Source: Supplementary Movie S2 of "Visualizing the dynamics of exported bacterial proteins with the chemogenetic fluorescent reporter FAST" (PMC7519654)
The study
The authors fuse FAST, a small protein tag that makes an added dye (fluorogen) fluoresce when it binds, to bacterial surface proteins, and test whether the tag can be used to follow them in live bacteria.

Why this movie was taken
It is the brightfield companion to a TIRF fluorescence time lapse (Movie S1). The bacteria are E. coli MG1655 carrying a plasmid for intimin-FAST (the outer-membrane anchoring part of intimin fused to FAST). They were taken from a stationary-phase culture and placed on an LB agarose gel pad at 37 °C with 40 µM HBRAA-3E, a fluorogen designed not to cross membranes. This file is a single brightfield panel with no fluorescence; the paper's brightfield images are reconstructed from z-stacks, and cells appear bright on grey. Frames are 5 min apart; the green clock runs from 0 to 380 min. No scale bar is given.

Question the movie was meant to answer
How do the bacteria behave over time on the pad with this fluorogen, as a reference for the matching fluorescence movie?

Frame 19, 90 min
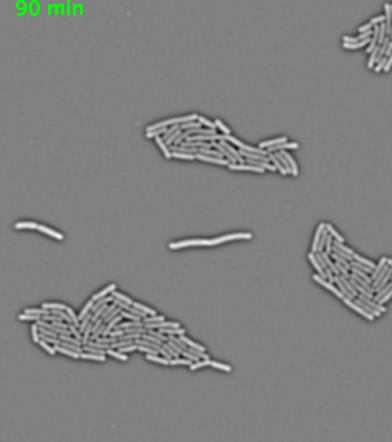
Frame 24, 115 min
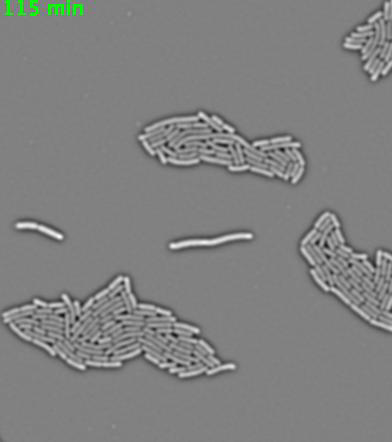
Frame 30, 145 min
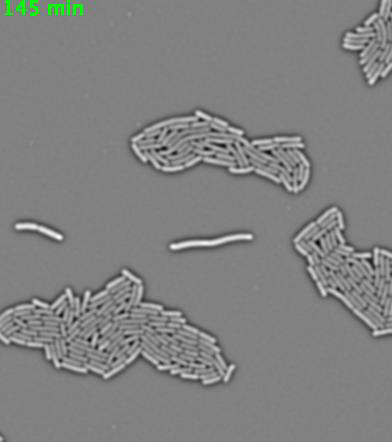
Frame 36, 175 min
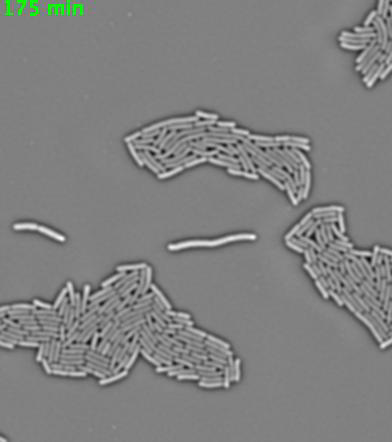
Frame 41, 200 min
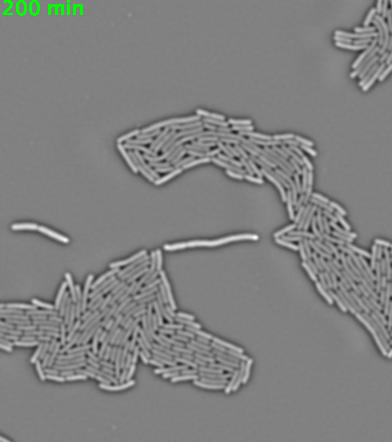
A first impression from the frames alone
Near-synchronous growth pause and recovery, independent of local crowding. Frames: fast colony growth fades after about 85 min. Both solitary rods hardly lengthen from about 115 to 155-160 min. From about 160 min the rods and at least two colonies speed up together, and late growth under heavy crowding is faster than at 115-155 min. Isolated and packed cells recover together, which argues against crowding or a purely cell-specific block. Established: E. coli in rich medium can pause while switching nutrients, and also slows under light, oxidative or membrane stress. Inference: a shared change such as a nutrient switch, oxygen supply, or dye or light stress with adaptation. The notes place a rise in the companion fluorescence at nearly the same time, so growth state may control how much tagged protein is made or labelled.

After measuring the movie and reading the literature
Two stalled bacteria restart growth together
In one field of E. coli, both isolated rods (2 of 2) stopped lengthening at different times and then restarted in the same 5-minute interval near 160 minutes, when 3 of 4 slowed colonies sped up a little and the surface-label signal nearly doubled; the shared cause is untested.

Limits first: this is one field. The only other movie able to repeat the growth restart, S4, showed none, and no dye-free, laser-free or temperature-logged control exists. The cause is untested.

The pattern itself is real but needs narrowing. Both solitary rods (2 of 2) truly stop: the left at about 50 min, the middle at about 95-100 min. Each then stays flat to within about half a pixel, apart from small noise steps in the left one. In the same 5-min interval, 160-165 min, both lengthen at both ends, well beyond the noise, and keep growing at 0.21-0.26 per hour. Stops 45 min apart followed by a joint restart suggest a shared cue rather than private timers, though two rods are few.

The colonies do something milder. From about 1.1 per hour (0.65 in the edge-cut top-right one) they fall to 0.16-0.32 per hour and none stops (0 of 4). Three of four rebound: bottom by 0.1 per hour and top-right by 0.26 are clear, while the right colony's gain is about one SD and falls back. The top colony shows no rebound in the window mean. 'Pause' fits the rods; 'slow-down with a small rebound' fits the colonies. Crowding cannot explain the rods.

In Movie S1, the same field, local fluorescence rises about 1.7-1.9-fold within 15 min in 4 of 4 colonies and in the one rod measured, then flattens. At such slow growth this is a poor fit to new synthesis, so I doubt that resumed growth drives the signal. Which came first is not resolved: the colony signal has risen by 160 min, before visible rod elongation, but change-point fits date the restart to 154-156 min.

A physical disturbance is a serious rival, because TIRF background, brightfield haze and slow drift also change near 160 min. Against it, Supplementary Fig. S5 shows the same abrupt step in 3 of 3 traces described as independent experiments, beginning at about 155, 165 and 170 min; one is probably this movie. A recurring, slightly shifted event fits an ageing, sealed pad better than a bump to the microscope.

The paper comments only that the signal is delayed. It plots the step; I found no mention of it or of the growth pattern in the passages read. Arrest and resumption are textbook. In the nearest study opened, single-cell resumption is broadly scattered (PMC3640066); what is left as new is the tight timing here and its coincidence with the label.

Verdict: a real restart, most likely a shared change in the pad (50%), with a physical disturbance second (35%). Brightfield from the other two Fig. S5 experiments would decide.

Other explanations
1. Physical disturbance or instrument change near 155-160 min (temperature, refocus, pad settling). About 35%. For: background, haze and drift change in the same 5-10 min; near one-frame TIRF step in the top colony; temperature would act on all cells. Against: rod contrast unchanged; unequal steps; similar steps in the other Fig. S5 traces need a recurring fault; 37 °C control stated. No log exists, so not excluded.

2. Light or dye stress with adaptation. About 10%. For: 479 nm, 10 mW, 300 ms; blue light arrests B. subtilis (PMC7193368, abstract only); cells look longer late (by eye). Against: recovery in one interval under presumably constant dosing is hard to explain.

3. Coincidence of single-cell lag exits. About 4%. Only 2 rods, so not negligible; the colony and fluorescence changes at the same time argue against.

4. Segmentation, focus or display artefact. About 1%: both ends move, growth is sustained, three measures agree for the bottom colony and rods.

5. Crowding does not explain isolated rods that pause.

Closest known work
Nearest opened: PMC3640066 (keyword passages), single-cell glucose-lactose shift. Same: E. coli arrests and resumes after a nutrient change. Differs: resumption there is broad (up to hundreds of minutes, mean 79 min); here 2 rods restart within 5 min, on LB, with no imposed switch. What is left as new is only that timing, in one field, and its coincidence with the FAST step.

Abstract only: PMC7193368 (blue or violet light halts B. subtilis growth; other species, no synchronous recovery in the abstract). PMC9719910 (E. coli changes growth immediately between spent and fresh media; imposed flow). PMC3901295 (glucose-acetate transition, expression reshuffled within about 10 min; defined substrate). PMC3073907 (sealed agar pads desiccate and lose oxygen).

Established knowledge: diauxic lag and growth slow-down in LB are textbook.

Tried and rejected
- Filled-threshold areas broke at gaps and frame edges; replaced by texture masks and flow divergence. Area jumps at 175 and 205 min are mergers and were excluded.
- First drift script failed, rerun; drift readings after about 215 min are invalid because cells enter the region.
- TIRF frame 39 (190 min) is a field-wide glitch and was not used.
- Cell-length skeletons merge touching cells; late lengthening is by eye only.
- Claim withdrawn on checking: that the fluorescence step clearly precedes the restart. The change-point fits (154-156 min) contradict that order.
- S5 cannot test elongation; S9 is too small for the same measurement.
- Searches found no report of synchronous restart on a pad; most hits were off-topic, so absence is weak evidence.

